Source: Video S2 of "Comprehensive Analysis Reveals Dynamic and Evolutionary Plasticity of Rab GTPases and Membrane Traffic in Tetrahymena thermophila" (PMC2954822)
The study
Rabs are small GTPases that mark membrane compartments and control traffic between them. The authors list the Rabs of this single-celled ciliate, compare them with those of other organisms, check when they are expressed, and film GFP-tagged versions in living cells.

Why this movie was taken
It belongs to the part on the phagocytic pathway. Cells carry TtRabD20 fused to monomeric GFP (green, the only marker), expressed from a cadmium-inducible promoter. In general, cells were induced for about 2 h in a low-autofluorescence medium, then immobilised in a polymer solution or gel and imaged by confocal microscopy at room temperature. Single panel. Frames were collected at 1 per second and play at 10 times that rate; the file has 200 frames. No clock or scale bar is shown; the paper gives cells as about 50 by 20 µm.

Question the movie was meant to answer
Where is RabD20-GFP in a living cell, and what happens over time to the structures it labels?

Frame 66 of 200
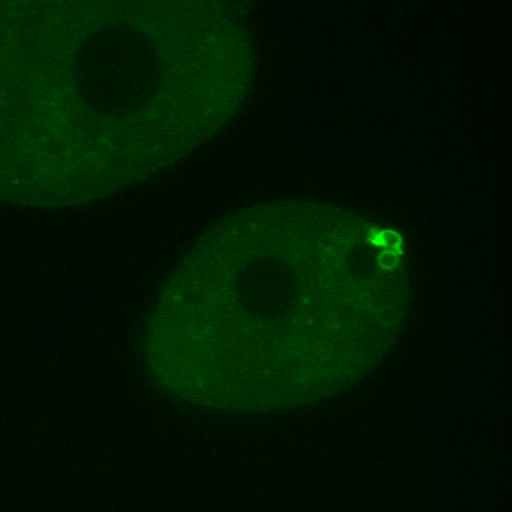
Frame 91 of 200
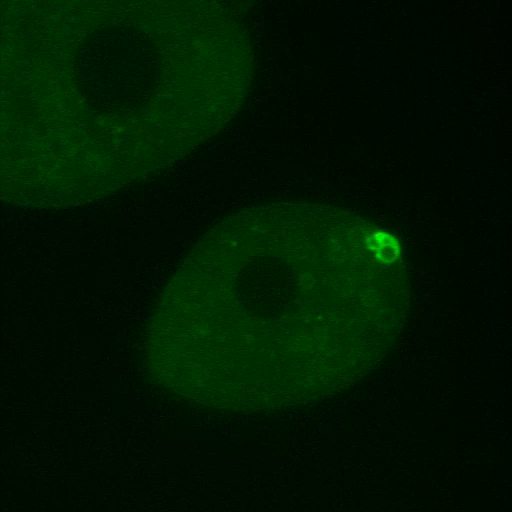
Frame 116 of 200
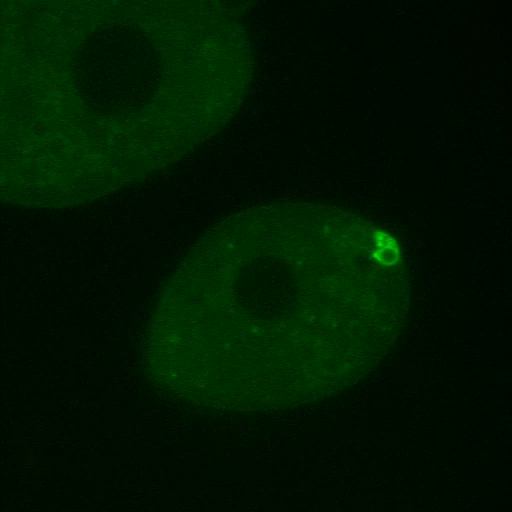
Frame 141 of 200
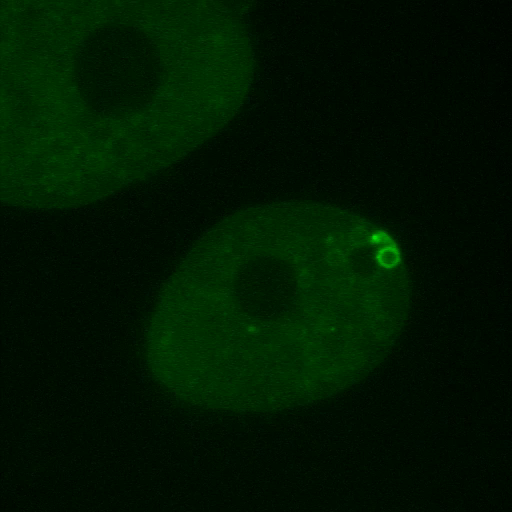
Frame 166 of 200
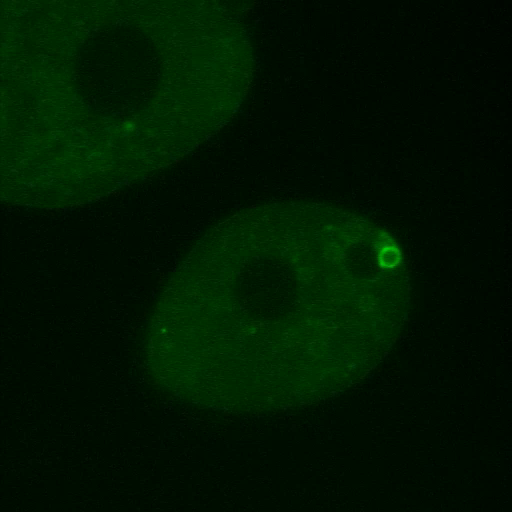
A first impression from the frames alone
Waiting vacuole gains RabD20 while its neighbours' membrane is being cleared. Seen: the third vacuole starts as the dimmest of the three. After the middle vacuole empties, its whole coat brightens, including the free side, while the cytoplasm and spent membrane fade (the notes measured about 1.8 times the contrast over cytoplasm). Inference: it either recruits RabD20 from the cytosol as it becomes competent for egestion, or receives Rab or labelled membrane from the collapsed vacuoles. The second option would be a hand-off between successive phagosomes at one site, which the background does not mention. Bleaching cannot cause an increase.

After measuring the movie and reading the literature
Waiting food vacuole brightens after neighbour empties
In one living Tetrahymena cell, the last of three waste-filled food vacuoles nearly doubled its coat of the protein RabD20, starting after the vacuole before it opened and its leftover membrane folded onto the waiting one; where the added protein came from is not known.

What cannot be decided comes first. This is one vacuole in one cell, filmed in one plane with one marker. The source of the added RabD20 is untested, and the only exchange test these frames allow gave at best a weak result (r about -0.2).

Tetrahymena egests waste by fusing old food vacuoles with the cytoproct. In Video S2 three RabD20-coated vacuoles wait in a row. The first collapses near frame 31-33, the second opens at frame 66, and the third fuses at about frame 87 of Video S3.

The brightening is real. The free side of the third vacuole is flat for 70 s (56-59 units above cytoplasm), then climbs unevenly to 104-112, 1.8-1.9 times, while cytoplasm and spent membrane fade. The free arc never saturates, vacuole size hardly changes, and it is brightest when little spent membrane remains to blur over it. One plane cannot exclude every focus effect.

Touching an intact neighbour was not enough: 65 s beside the second vacuole gave no gain. The gain starts at 71-73, when the opened membrane folds onto the third vacuole. Half-rise then moves round from the contact side, frame 71 to frame 122. Signal in the surrounding ring jumps early, then stays within 29,700-36,200 as it evens out. The rise ends near frame 158, as the outside pool runs out. This favours local transfer, at about 40%.

Several measurements go the other way. Folds touching the coat are counted with it. Almost half the gain is late, when most of the pool has gone; the vacuole's peak still creeps up in Video S3; a faint distant vacuole rises slightly without contact; and the cell's cytosol falls a little relative to its neighbour during the rise. Recruitment from the cytosol by an activator at the site is therefore almost as likely (38%).

The second vacuole also brightens after the first collapses, but graded by distance from the folds, so it is not a clean repeat. None of four other movies has an independent event.

The source paper describes successive egestion and, after the third fusion, RabD20 on new vesicles; in the passages and figures opened it does not report this gain. The nearest paper opened, on Dictyostelium, speculates that vesicles retrieved from old phagosomes supply new ones. What remains new is a timed gain of a Rab on a waiting phagosome. I score it as a new case of a known kind, with the hand-off an open reading.

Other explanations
A. Recruitment of RabD20 from cytosol, triggered by V2 egestion or by arrival at the site; about 38%. For: usual Rab behaviour; large cytosolic pool; late gain; the slight rises in S3 and in the distant vacuole; target-cell cytosol falls relative to the neighbour cell during the rise (1.076 to 0.993; whole-body ratio 1.020 to 0.957), though bleaching may differ between cells. Against: spread from the contact side and the stop near pool exhaustion; an activator localised at the site could mimic both.
B. Spent membrane wraps V3 as a second, unresolved layer without transfer; about 12%. For: folds drape over V3. Against: an even bright ring persists for 86 further frames in S3.
C. Focus, blur or display; about 10%. Against: checks in observation_details; one plane cannot exclude it. Bleaching cannot raise signal. S2-to-S3 scale is consistent (neighbour cell 29.1 to 41.3, factor 1.42; coat 104 to 147).
Slow maturation wholly independent of the neighbour is a form of A, disfavoured by 65-70 flat seconds before the opening of V2.

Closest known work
Nearest opened: PMC2796722 (Clarke 2010, Dictyostelium; passages): V-ATPase leaves phagosomes in vesicles before exocytosis, and the authors speculate these may join vesicles that fuse with a new phagosome. Same: re-use of membrane protein between phagosomes. Different: transmembrane pump, new not waiting phagosome, delivery not tracked. PMC2954822 (opened): same movie; retrieval to new vesicles after the last egestion. Not opened, abstract openings only: PMC3335809 (gradual Rab20 recruitment to macrophage phagosomes, no neighbour effect) and PMC5681557 (Rab5 in granule-granule fusion of mast cells). What is left as new: the timed gain of a Rab on a waiting phagosome after its predecessor opens, n = 1. Nine searches, open-access papers only; the Paramecium EM work on retrieval was not read.

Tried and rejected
First tracker left V3 after frame 66; replaced by keypoint-guided tracking checked by eye. V2 as a repeat: after V1 collapses at about frame 31-33, arcs rise by distance from the spent membrane (310-335 degrees 91-97 to 137; 0-25 degrees 88 to about 104; 25-45 degrees 92 to 101), while 145-175 degrees stays at 118-127 until the last bin, 136. Nearby folds and blur could do this, so not counted. V3, not touching the V1 membrane, was flat in that interval. Exchange test: r about -0.2 or weaker. The first version cited target-cell dimming as mostly preceding the rise; with the local cytosol box the ratio also falls during it, so it is now listed for rival A. S4 vesicle viewed, not tracked.

